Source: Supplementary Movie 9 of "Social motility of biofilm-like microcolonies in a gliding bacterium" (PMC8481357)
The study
The authors grow the rod-shaped soil bacterium Flavobacterium johnsoniae in 2 µl drops (2 mm wide) under fluorinated oil on a glass surface. They film the cultures over 24 h to study how cells move and organise on the surface, using wild type, mutants and an inhibitor. Individual cells of this species were already known to move over surfaces by gliding, without flagella or pili.

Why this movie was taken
It is a close view of single cells early in the culture, to examine their orientation and movement. Wild-type cells, no treatment, 7 h after inoculation at 10^7 CFU/ml. Single-panel bright-field view at 60×, no stain or fluorescent marker; the focal plane is about 5 µm above the glass. The average size of a single bacterium in the study is 6.7 µm. There is no printed clock or scale bar. The caption gives 30 s and 2.5× accelerated, but also says 1 s of video equals 2.5 min; these disagree, so the true time scale is unsure.

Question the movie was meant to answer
How are individual cells oriented relative to the surface, and how do they move, when apart and when near other cells?

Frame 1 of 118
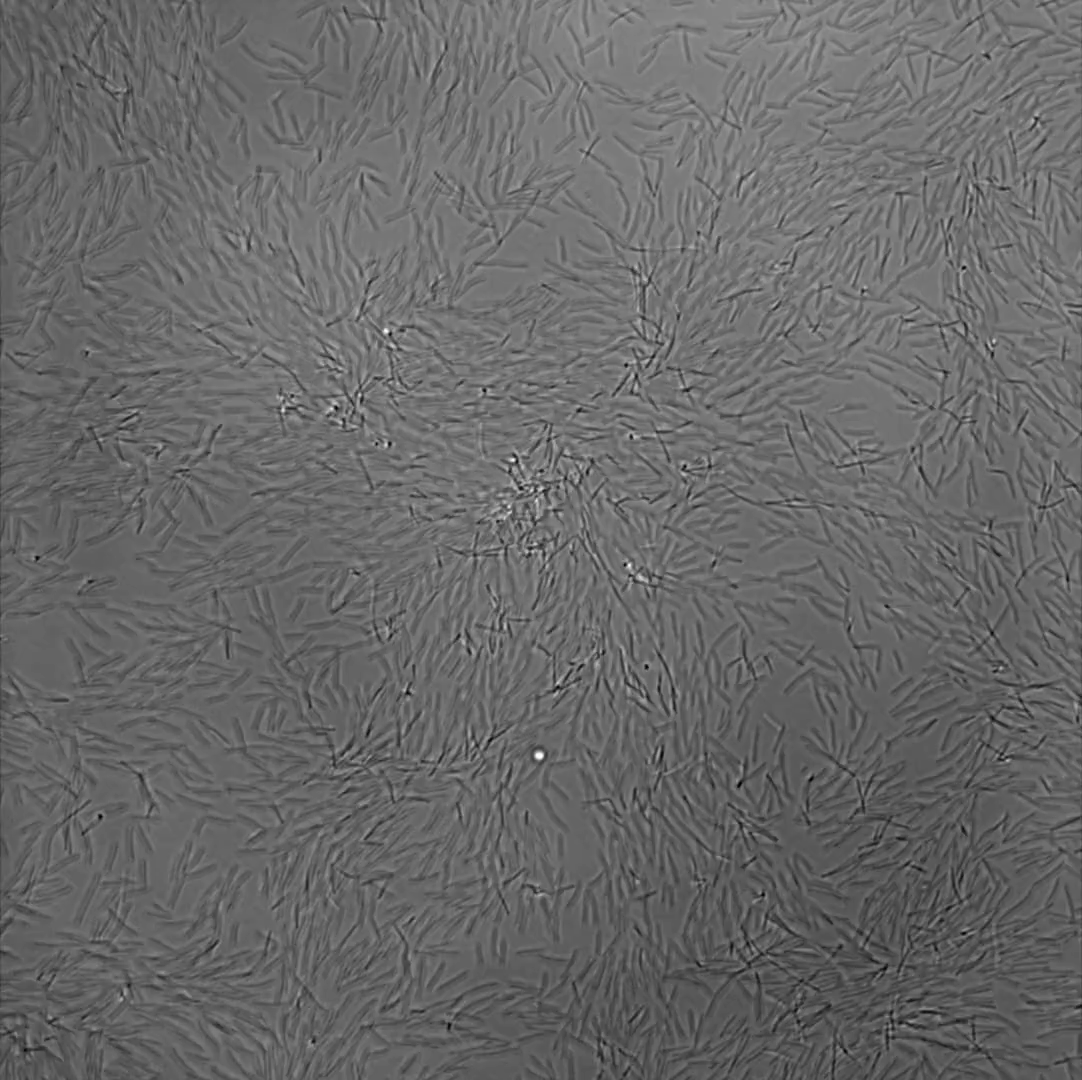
Seven hours into growth, Flavobacterium johnsoniae has covered much of the glass with a loose, mostly single layer of rods, each free to crawl by gliding. From other work, a motor in the cell envelope, driven by the proton gradient, carries adhesins such as SprB along a looping track on the cell surface (PMC12239597). When an adhesin grips the glass, the cell body is pushed along its long axis. The type IX secretion system delivers these adhesins to the surface. Fluorinated oil holds dissolved oxygen well enough for cell culture (PMC6778136), so the oil itself should not starve the drop of the oxygen that supports gliding, although dense growth could still draw it down.

Most rods lie flat, with their full length visible. In crowded areas, neighbours point the same way in curving streams, as expected when elongated cells collide and align, though growth and division could also contribute. Beside the open patches, orientations are more mixed. Near the centre, rods cross and overlap in small tangles with compact bright and dark spots. With focus about 5 µm above the glass, the sharper, darker rods are probably raised or tilted, and some spots may be cells standing on one pole; debris or rounded cells could look similar. The coming frames can test which cells glide, pivot or stand up, and whether neighbours change that behaviour.

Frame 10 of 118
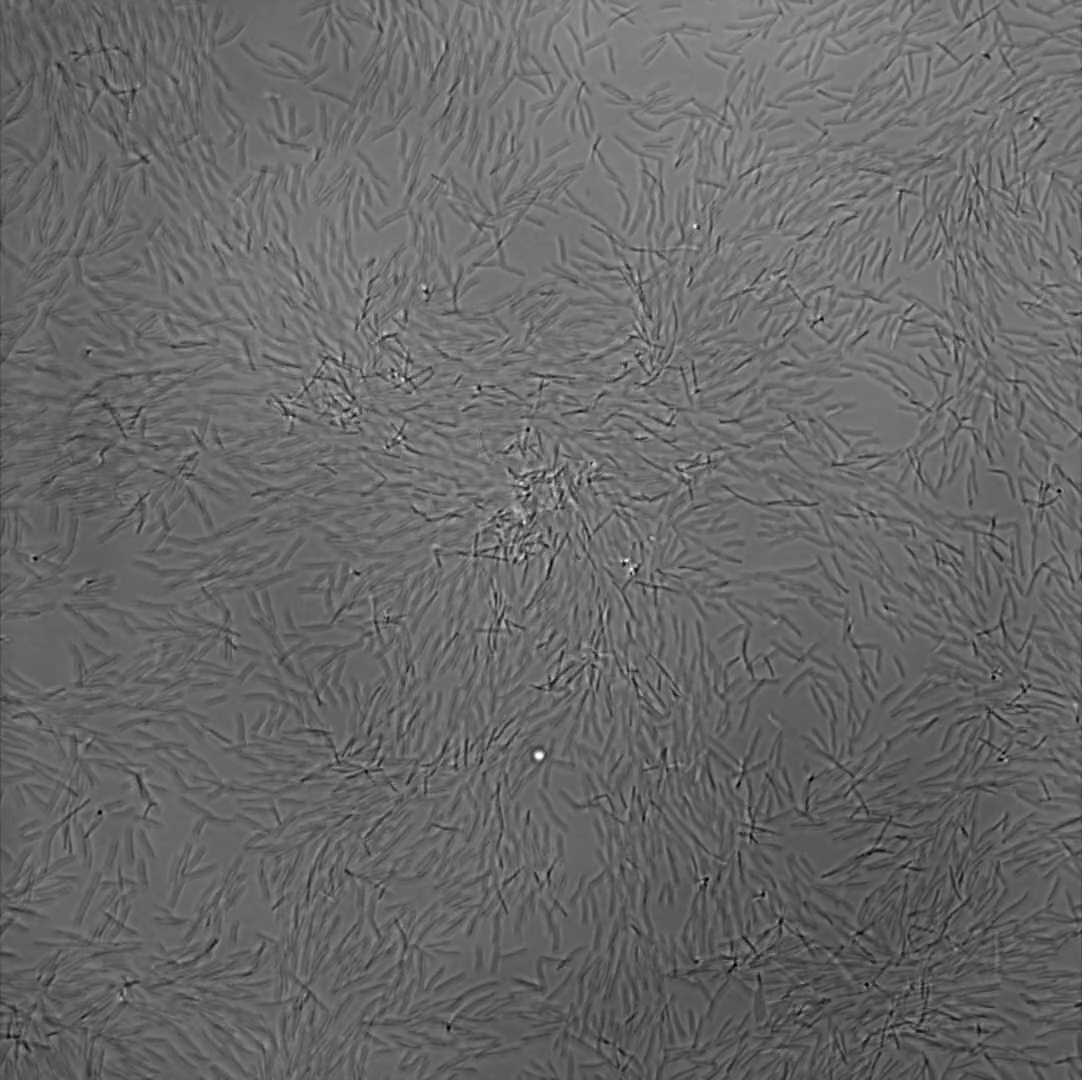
The population keeps its overall order while a minority of cells is very active. Most flat rods in the curving streams keep their position and heading, as do many beside the open patches. Over these ten frames, flat areas typically shift by less than about a tenth of a body length, and hardly at all from one frame to the next, so most of these cells barely glide. Single wild-type cells on glass can run at about 2 µm/s in other work (PMC12239597); contact with neighbours or a firm hold on the glass may restrain them here.

The fast changes are among the sharper, probably raised rods. In the central tangle, crossing angles and compact bright spots change from frame to frame, yet the tangle stays in place, with more elongated dark rods along its lower edge by the end. Some isolated spots vanish and others appear elsewhere, as expected if cells tip between upright and flat, although a drifting cell could look the same. Probably one pole stays attached while adhesin movement swings the body, and neighbours obstruct lying flat. The large round bright spot never moves or changes, so it is more likely debris than a standing cell.

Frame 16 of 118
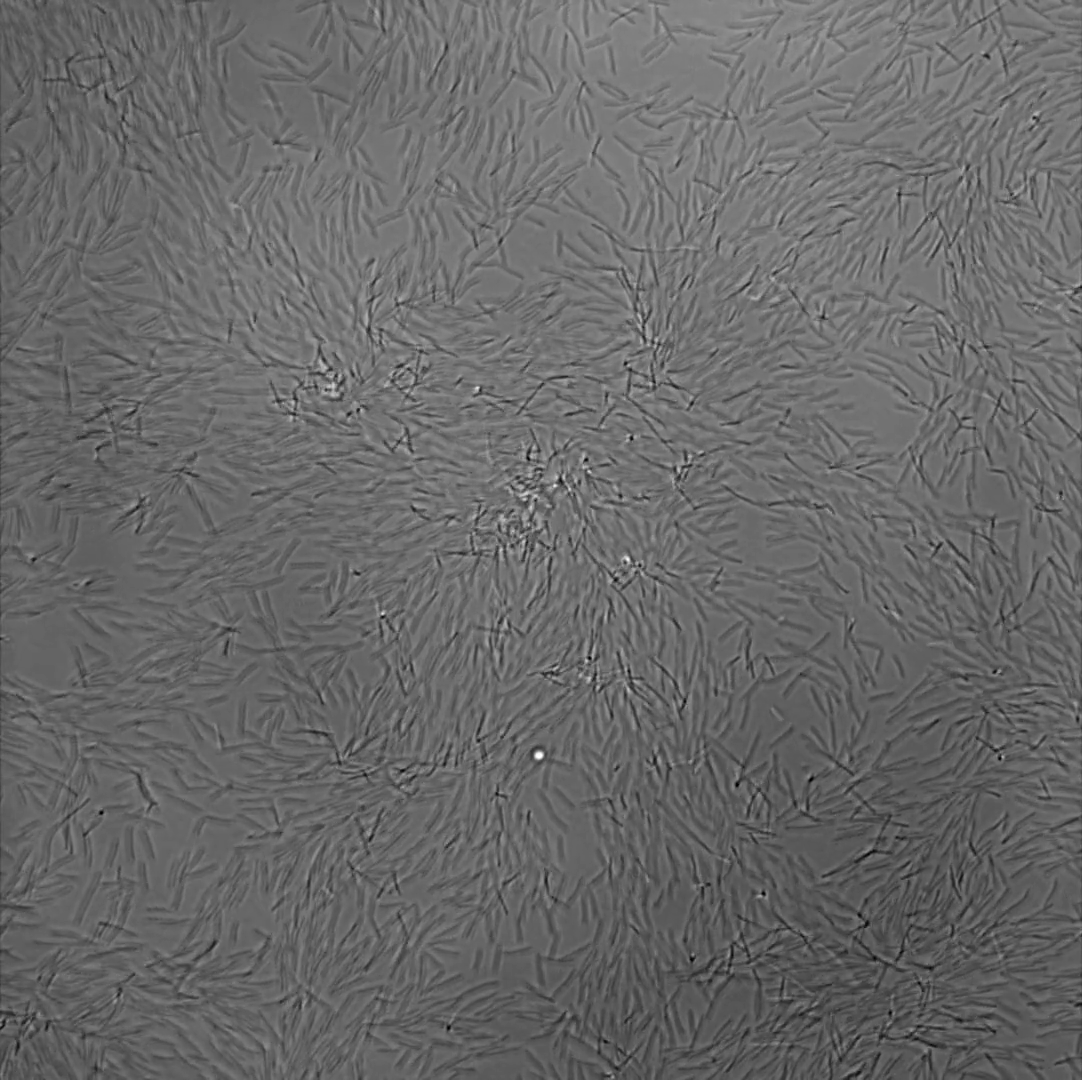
The tilting cells stay active at fixed sites, while the flat rods around them barely reorient. The central tangle still reshuffles its crossings without travelling. In the tangle to its upper left, an open mesh of crossed rods gives way to a compact group of bright spots by the end, probably because several rods tipped toward upright. A smaller cluster below the central tangle also gains bright points among its crossed rods. One small spot just above the central tangle keeps its place but varies in brightness, as expected if an attached cell rocks or bobs through focus rather than gliding away.

The central tangle lies where streams with different headings meet: rods run sideways on its left and fan downward beneath it. Crowded rods cannot all align there, so neighbours may lever some off the glass. In other bacteria, such mismatches can promote new layers. Local differences in adhesion could also fix these sites, and no growth of the tangle is clear yet.

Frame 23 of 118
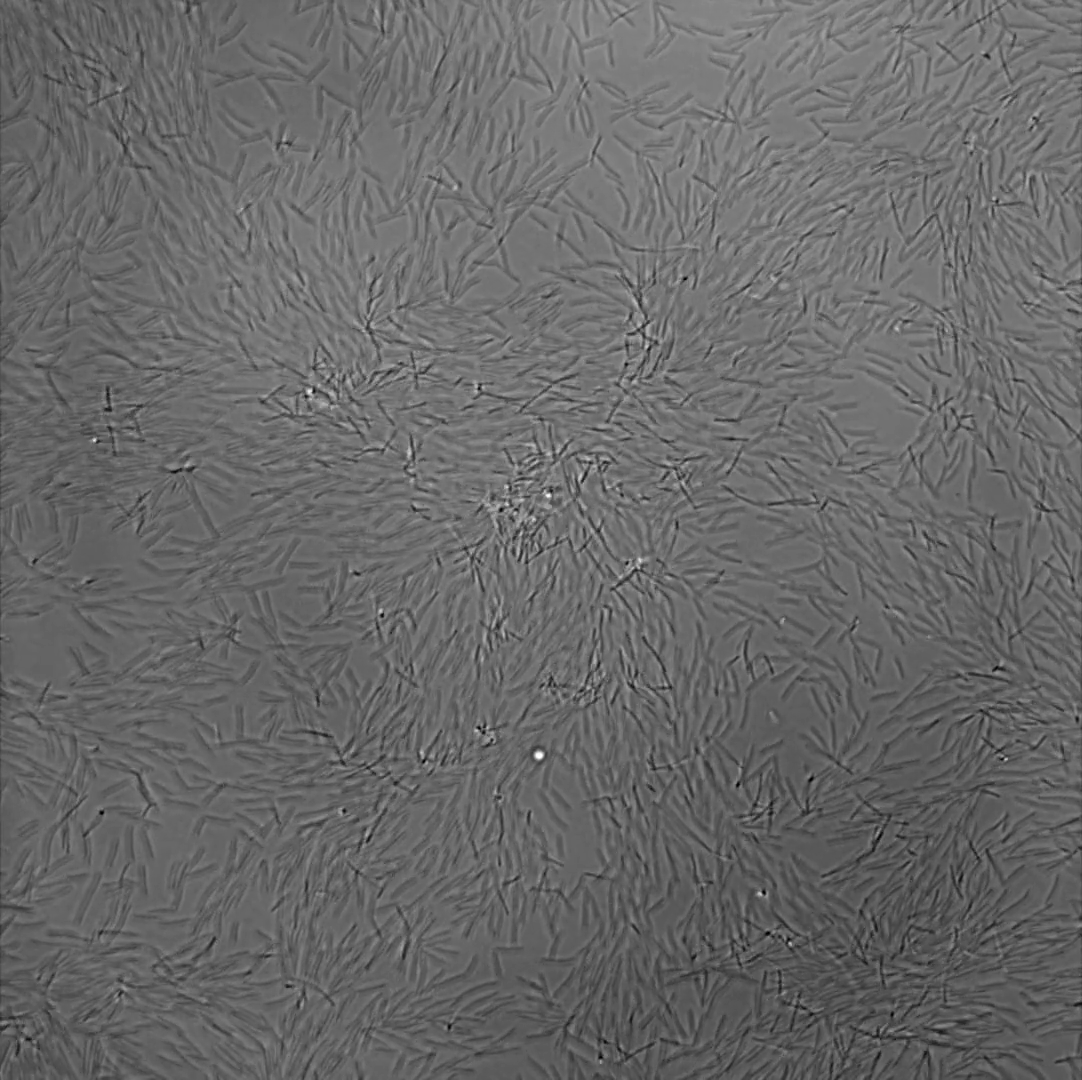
Tilting now looks reversible, and new sites can start among aligned cells. The compact group in the tangle to the upper left of the central one opens again into crossed rods with fewer bright spots, so cells that had probably stood up are lying back toward the glass. The small cluster below the central tangle likewise trades its bright points for a row of dark, crossed rods. Meanwhile, just left of the round debris, a band of roughly parallel rods gains a few darker cells, then gathers into a tight knot of bright and dark spots by the end.

That knot weakens the idea that only permanent adhesive patches or clashing streams set these sites. Probably one or two cells lift by a pole and jostle close neighbours, although a cell arriving from above could also start it. The central tangle shifts its bright spots toward its lower left without clearly growing, and most flat rods keep their headings, so the activity remains local.

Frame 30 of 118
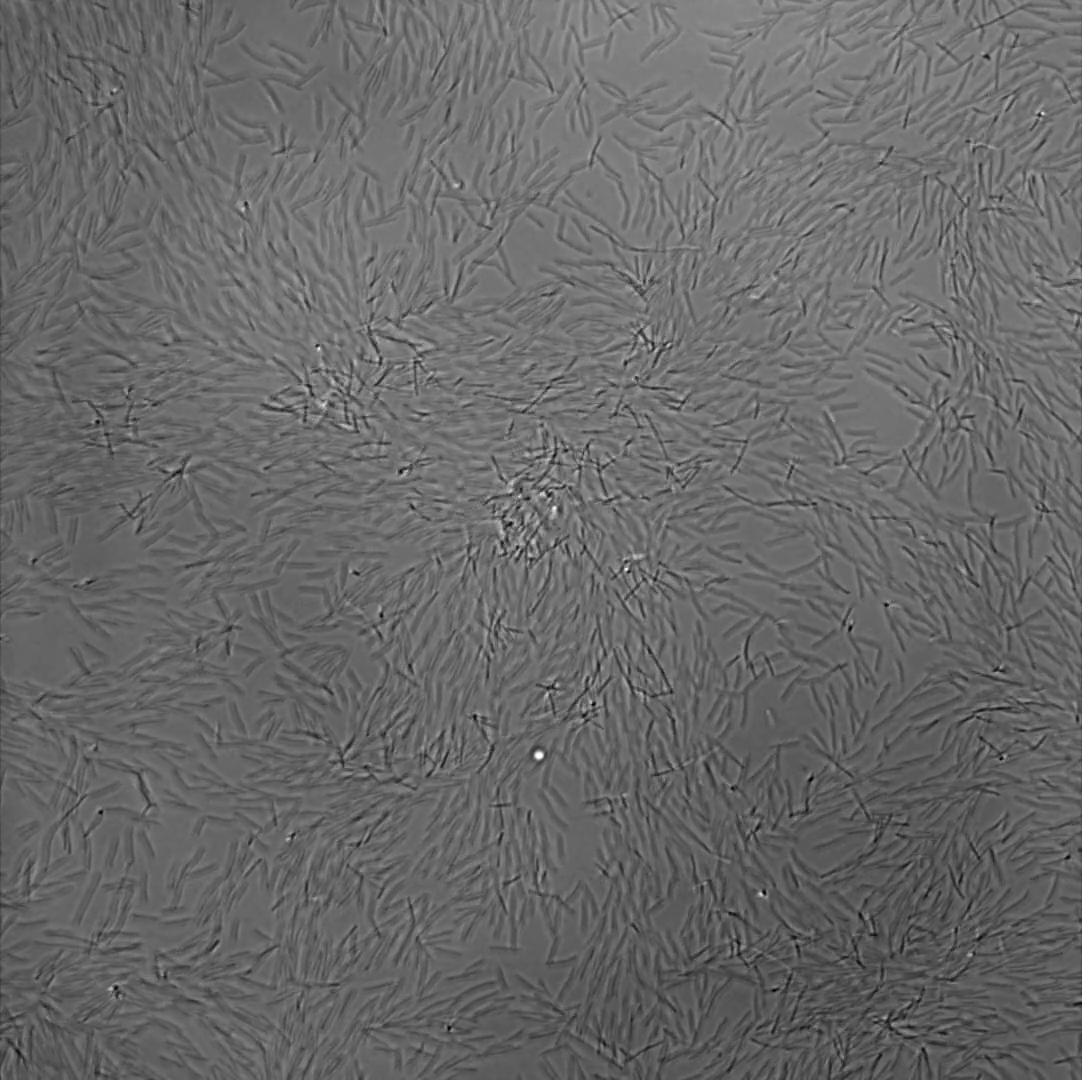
The lifted state looks brief at a new site and more lasting at some older ones, but crowding alone does not set its length. The knot left of the round debris loosens almost at once: its bright spots shift and fade, leaving a few dark, elongated rods and then little more than a small remnant among aligned neighbours. Those cells probably tipped back down or slid apart, which fits tilting better than firm clumping, though some could have left the focal plane. By contrast, a single cell well to the left of the central tangle, apparently end-on since before this interval, keeps its place as a compact spot with no tangle around it.

The row of crossed rods below the central tangle instead resolves into two small groups, the left one star-like, with rods radiating from a shared point. Such a star could form if several cells hold on near one spot while their free ends swing, but rods merely crossing would look similar. The central tangle persists, reorganising its bright spots within much the same footprint, so its members turn over in orientation while the site endures. The surrounding flat streams keep their headings.

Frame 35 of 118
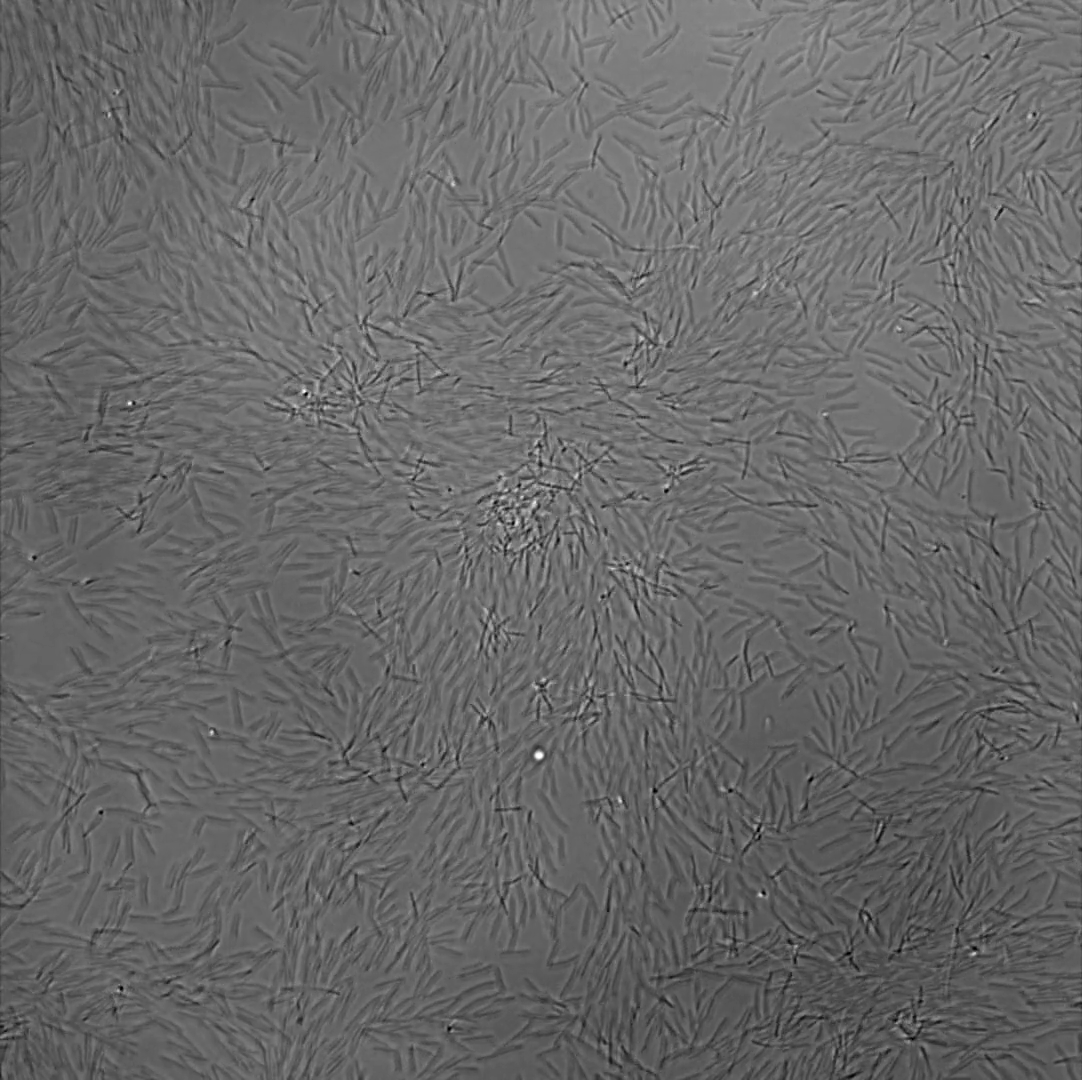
Several raised groups now take the same form, rods fanning out from a shared point, which strengthens the idea that cells hold on near one end while their bodies swing. Up and to the left of the round debris, a dark remnant first tightens into a compact spotted knot and then opens into a small star. The star beside it blurs into crossed rods and re-forms. Nearly upright cells lowering their free ends around a common hold would produce this order, although side-on crossing could mimic it.

The central tangle loses its few large bright spots and becomes a tighter mosaic of small ones on its lower left, while crossed rods remain at its upper right. Probably more cells there are steeply tilted and packed together, though spot size also depends on height in focus. Farther away, toward the lower right, a spotted cluster with radiating rods appears among crowded cells. Such tilting is therefore widespread, while most flat rods keep their headings.

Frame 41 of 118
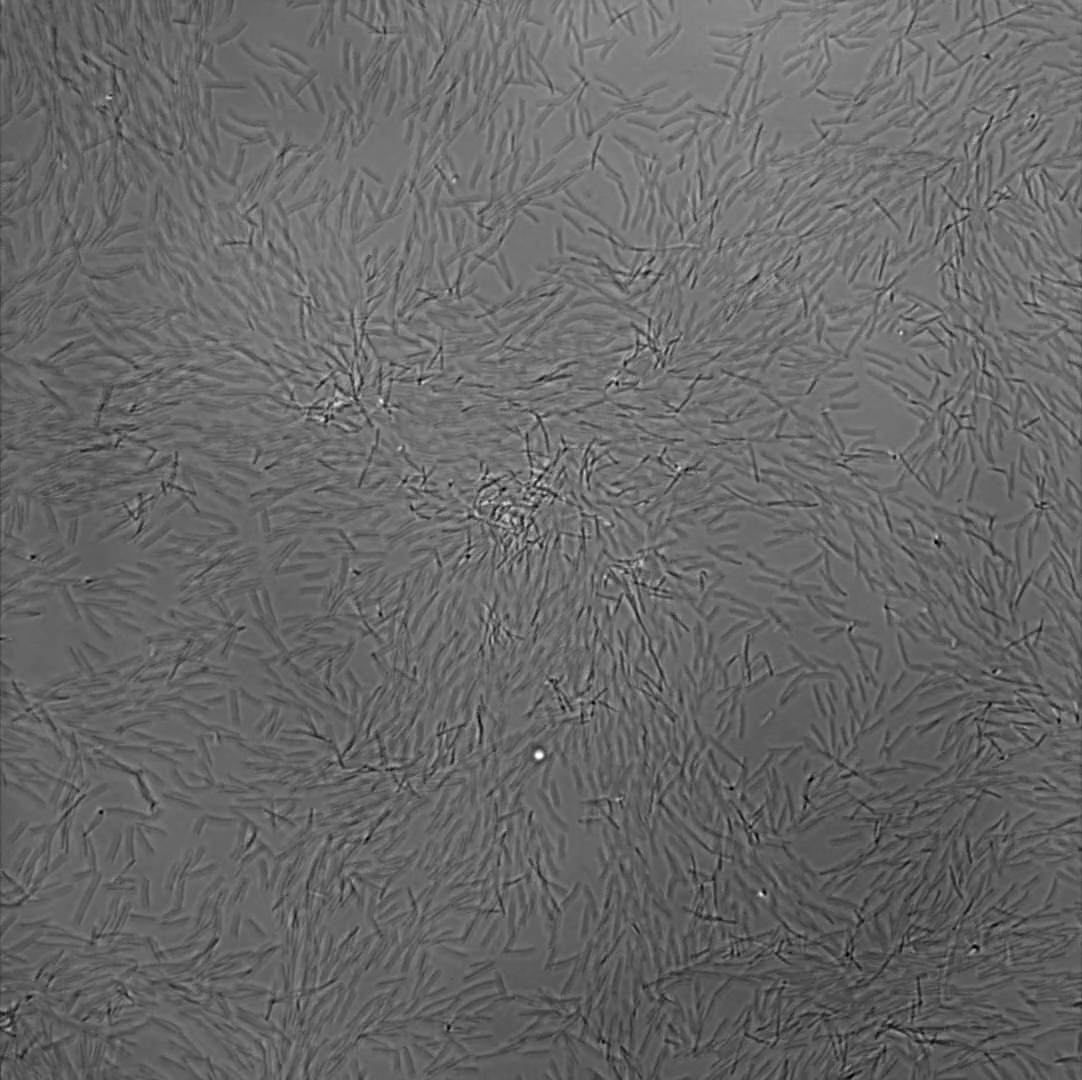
The fanned groups now differ in how long they last, so a shared hold can be lasting at one site and brief at the next. Above the round debris, the star narrows to rods swung to one side, then opens into an angular frame that joins the crossed cells beside it. Its dark centre nevertheless stays within about half a cell length, so the rods probably swing around a hold that endures, or around several poles held close together. The smaller star to its left gives way to a few nearly parallel rods pointing one way, while other raised rods appear about one cell length farther left. Some of its cells probably swung together or released, and neighbours may have tipped up beside them.

The central tangle also relaxes: its fine mosaic of spots becomes a smaller bright core wrapped by longer dark rods, as expected if steeply tilted cells lean back toward the glass. The spotted cluster far to the lower right likewise becomes crossed rods. To the lower right of the central tangle, however, a bright-cored group keeps its site, with rods fanning downward. Most flat streams still hold their headings.

